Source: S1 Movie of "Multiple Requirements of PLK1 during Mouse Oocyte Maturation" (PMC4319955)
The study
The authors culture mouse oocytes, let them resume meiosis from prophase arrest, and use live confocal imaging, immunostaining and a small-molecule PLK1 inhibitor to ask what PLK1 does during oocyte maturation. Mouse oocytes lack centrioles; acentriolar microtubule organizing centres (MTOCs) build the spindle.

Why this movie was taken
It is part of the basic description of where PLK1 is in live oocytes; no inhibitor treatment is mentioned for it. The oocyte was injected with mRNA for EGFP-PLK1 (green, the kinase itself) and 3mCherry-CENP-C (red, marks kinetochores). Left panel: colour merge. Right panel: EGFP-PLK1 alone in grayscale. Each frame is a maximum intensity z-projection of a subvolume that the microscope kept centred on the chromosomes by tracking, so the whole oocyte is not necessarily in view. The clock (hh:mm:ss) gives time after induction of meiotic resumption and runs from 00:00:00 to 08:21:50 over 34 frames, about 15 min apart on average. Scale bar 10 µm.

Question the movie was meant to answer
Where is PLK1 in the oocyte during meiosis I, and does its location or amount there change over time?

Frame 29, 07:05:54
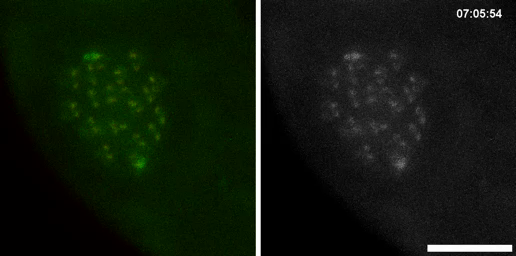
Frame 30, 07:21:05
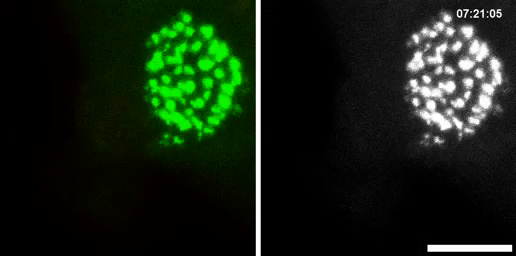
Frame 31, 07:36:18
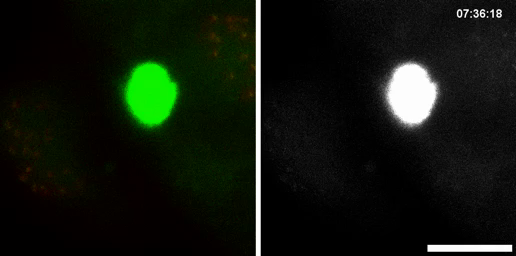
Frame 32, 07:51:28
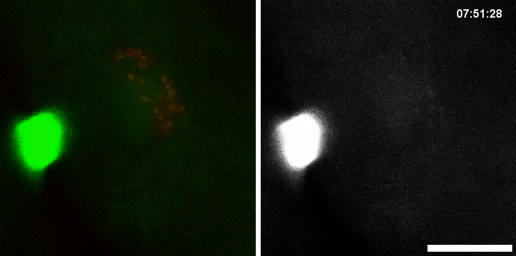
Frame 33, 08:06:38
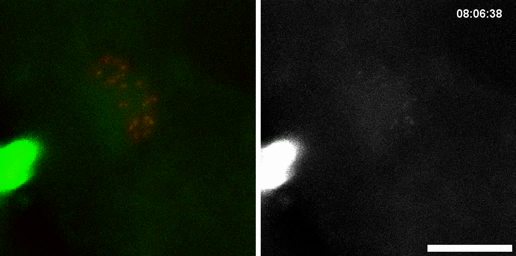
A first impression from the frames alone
Midzone PLK1 first appears as about 50 separate bodies with a footprint like the earlier kinetochore field, then becomes one body within 15 min. Seen: at 07:21 about 50 saturated bodies lacking CENP-C fill a disc about 11 by 15 µm, close to the 11 by 13 µm kinetochore field of 07:05; by 07:36 there is one body about 6 by 7.5 µm. Established: PLK1 accumulates at anaphase midzones. Inference: the matching footprint suggests that bundles form where bivalents stood, perhaps bridging fibres between parting homologues, before furrow ingression or bundling motors gather them. There are more bodies than the 20 bivalents, so a one-to-one relation is not supported; two or more bundles per bivalent is possible. The modular start could reveal how an acentrosomal spindle seeds its midzone.

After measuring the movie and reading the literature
Egg's dividing-plane PLK1 starts as many clumps
In the one filmed mouse egg, the enzyme PLK1 is caught in a single frame as roughly 45 separate bright clumps across a disc as the chromosomes part, and 15 minutes later it is one compact mass; this fits ordinary microtubule bundles being gathered, while a test for a match between clump positions and earlier chromosome positions found none.

When a mouse oocyte divides, microtubules from the two half-spindles overlap midway between the parting chromosomes. PLK1 moves there in anaphase, as the source paper says. The question is whether it arrives as separate units laid out like the bivalents.

First, what is missing. This is one oocyte and one frame; no other movie carries PLK1. Tubulin in the same cell, a furrow block and faster imaging are needed and cannot be had here. The one test of the bivalent idea that could be run came out against it.

The observation itself holds. At 07:21 the signal is a disc of distinct bodies; between neighbours it drops to a median 44% of the dimmer peak, although many peaks are clipped. The count is softer than stated: about 45, plausibly 30-55. The disc, about 14.5 by 10.5-11.5 µm, resembles the earlier kinetochore field of 13.8 by 9.6 µm. Fifteen minutes later there is one saturated body, about 7.4 by 5.9 µm, between two kinetochore groups 27 µm apart, with a cleft between egg and polar body.

The most economical reading, inferred, is anaphase midzone bundles seen nearly end-on. In another oocyte the side-on midzone is a flat PLK1 plate about 15 µm long. In the tubulin movie's control oocyte the spindle goes from about 13.5 µm wide to about 6 µm at the constriction around segregation, although separate bundles are not resolved there. Published work reports a 13-minute midzone-narrowing phase in mouse meiosis I. The furrow is therefore a plausible cause of the gathering; it is untested, and part of the shrinkage is a change in viewing angle.

The link to bivalents is not supported. A matching footprint is what anything filling the spindle would show. Aligning frame 29 kinetochores to the bodies did no better than randomised positions (all 8 in a check did better than the data), whereas three real pairs of successive kinetochore frames each beat all 8, by small margins. Tilt between frames was not modelled, so the idea is weakened, not excluded. Similar numbers, 37-40 kinetochore spots and about 45 bodies, remain suggestive only; near one-to-one bundles are known in human metaphase.

The paper shows only the compact body or an edge-on plate. The nearest paper opened already follows mouse oocyte midzone proteins into the midbody. What is left is one face-on picture of separate PLK1 bodies; one likely mitotic precedent could not be read. It is a clear view of a known kind of structure.

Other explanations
1. Bodies seeded where bivalents stood (first reader's inference). Tested, and it came out against: best alignment of frame 29 kinetochores to bodies is 0.53 µm median, worse than or equal to nearly all randomised layouts (8 of 8; null 0.44-0.53). The same test does detect persistence over 15 min between kinetochore frames: 28-29, 26-27 and 23-24 each beat 8 of 8 randomised layouts (narrow margins, 0.01-0.04 µm), as does a synthetic positive (0.27 against 0.50-0.58). Pair midpoints: 0.35 against 0.32-0.40, also no match. The footprint match follows from both filling the spindle cross-section. Left for it: similar counts (37-40 kinetochore spots, about 45 bodies) and near one-to-one PRC1 bundles in HeLa metaphase. Not fully refuted: spindle tilt between frames 29 and 30 was not modelled, and bodies may have moved or merged. About 10%.
2. Bodies are kinetochores or chromosomes with PLK1. Against: kinetochore PLK1 in frame 29 is dim (maximum green 134); in frame 31 kinetochores lie apart from the green. Under 5%.
3. Display artefact of a continuous plate. Against: valley/peak 0.44 and gaps in the separate grey panel. Under 5%. Saturation hides true sizes.
4. Compaction is only a change of view. Partly true; but the in-plane width falls from at least 10.5 to about 7 µm and a furrow is visible. As sole cause about 10%.
5. EGFP-PLK1 overexpression exaggerates the bodies. Untested; Fig S1 uses the same construct. About 10%.

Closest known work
Nearest opened: PMC10654508, mouse oocyte midbody study; MKLP1, PRC1 and MKLP2 at the anaphase I midzone, live MKLP1-GFP from midzone to capped midbody. Same structure and transition; different proteins; passages read give no end-on modules or count. Left as new: one face-on frame of separate PLK1 bodies.
PMC4319955 (opened; source): same PLK1 midzone relocation; separate bodies not described.
PMC6168559 (opened): mouse MI anaphase; midzone narrowing over 13.3 min before marked constriction; no PLK1 or bundles.
PMC7253481 (opened): PRC1 at the mouse oocyte midzone in anaphase I; no bundle count.
PMC5845649 (opened; review): PRC1 bundles and kinetochore pairs nearly one-to-one in HeLa metaphase.
PMC8500333 (opened): central spindle bundles compacting, RPE1 cells, mainly axially.
PMC10156168 (opened): PLK-1 on midbivalent then central spindle in C. elegans oocytes; states mammalian oocyte PLK1 goes to central spindle, then midbody.
PMC5575893 (opened): PLK1 at the midzone in pig oocytes, telophase I; no substructure.
PMC13081819 (opened, preprint): individually resolvable mammalian anaphase midzone bundles.
PMC2680336 (opened): PLK1 self-organisation at the human midzone; no bundle count in the passage read.
PMC10551706 (tried, not available): title, seen in a reference list, is lateral and longitudinal compaction of PRC1 overlap zones; possibly the closest mitotic precedent, unread.

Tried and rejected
Kinetochore-to-body registration: no match, repeated with positive controls that passed; this counts against seeding at bivalents.
Spacing regularity: mean nearest neighbour 1.37 µm against 0.90 µm for random points, rejected as evidence of order because body size and peak finding impose a minimum spacing.
Integrated signal across frames 30-31 as a test of conserved material: fell by about half or less, but rejected because 59-74% of frame 31 pixels are clipped.
A mask hull gave an impossible 35 µm diameter from stray pixels outside the disc and was discarded.
S4 kinetochore movie: ends in early anaphase with no midzone marker.
High-pass filtering of S3 did not reveal anaphase bundles.

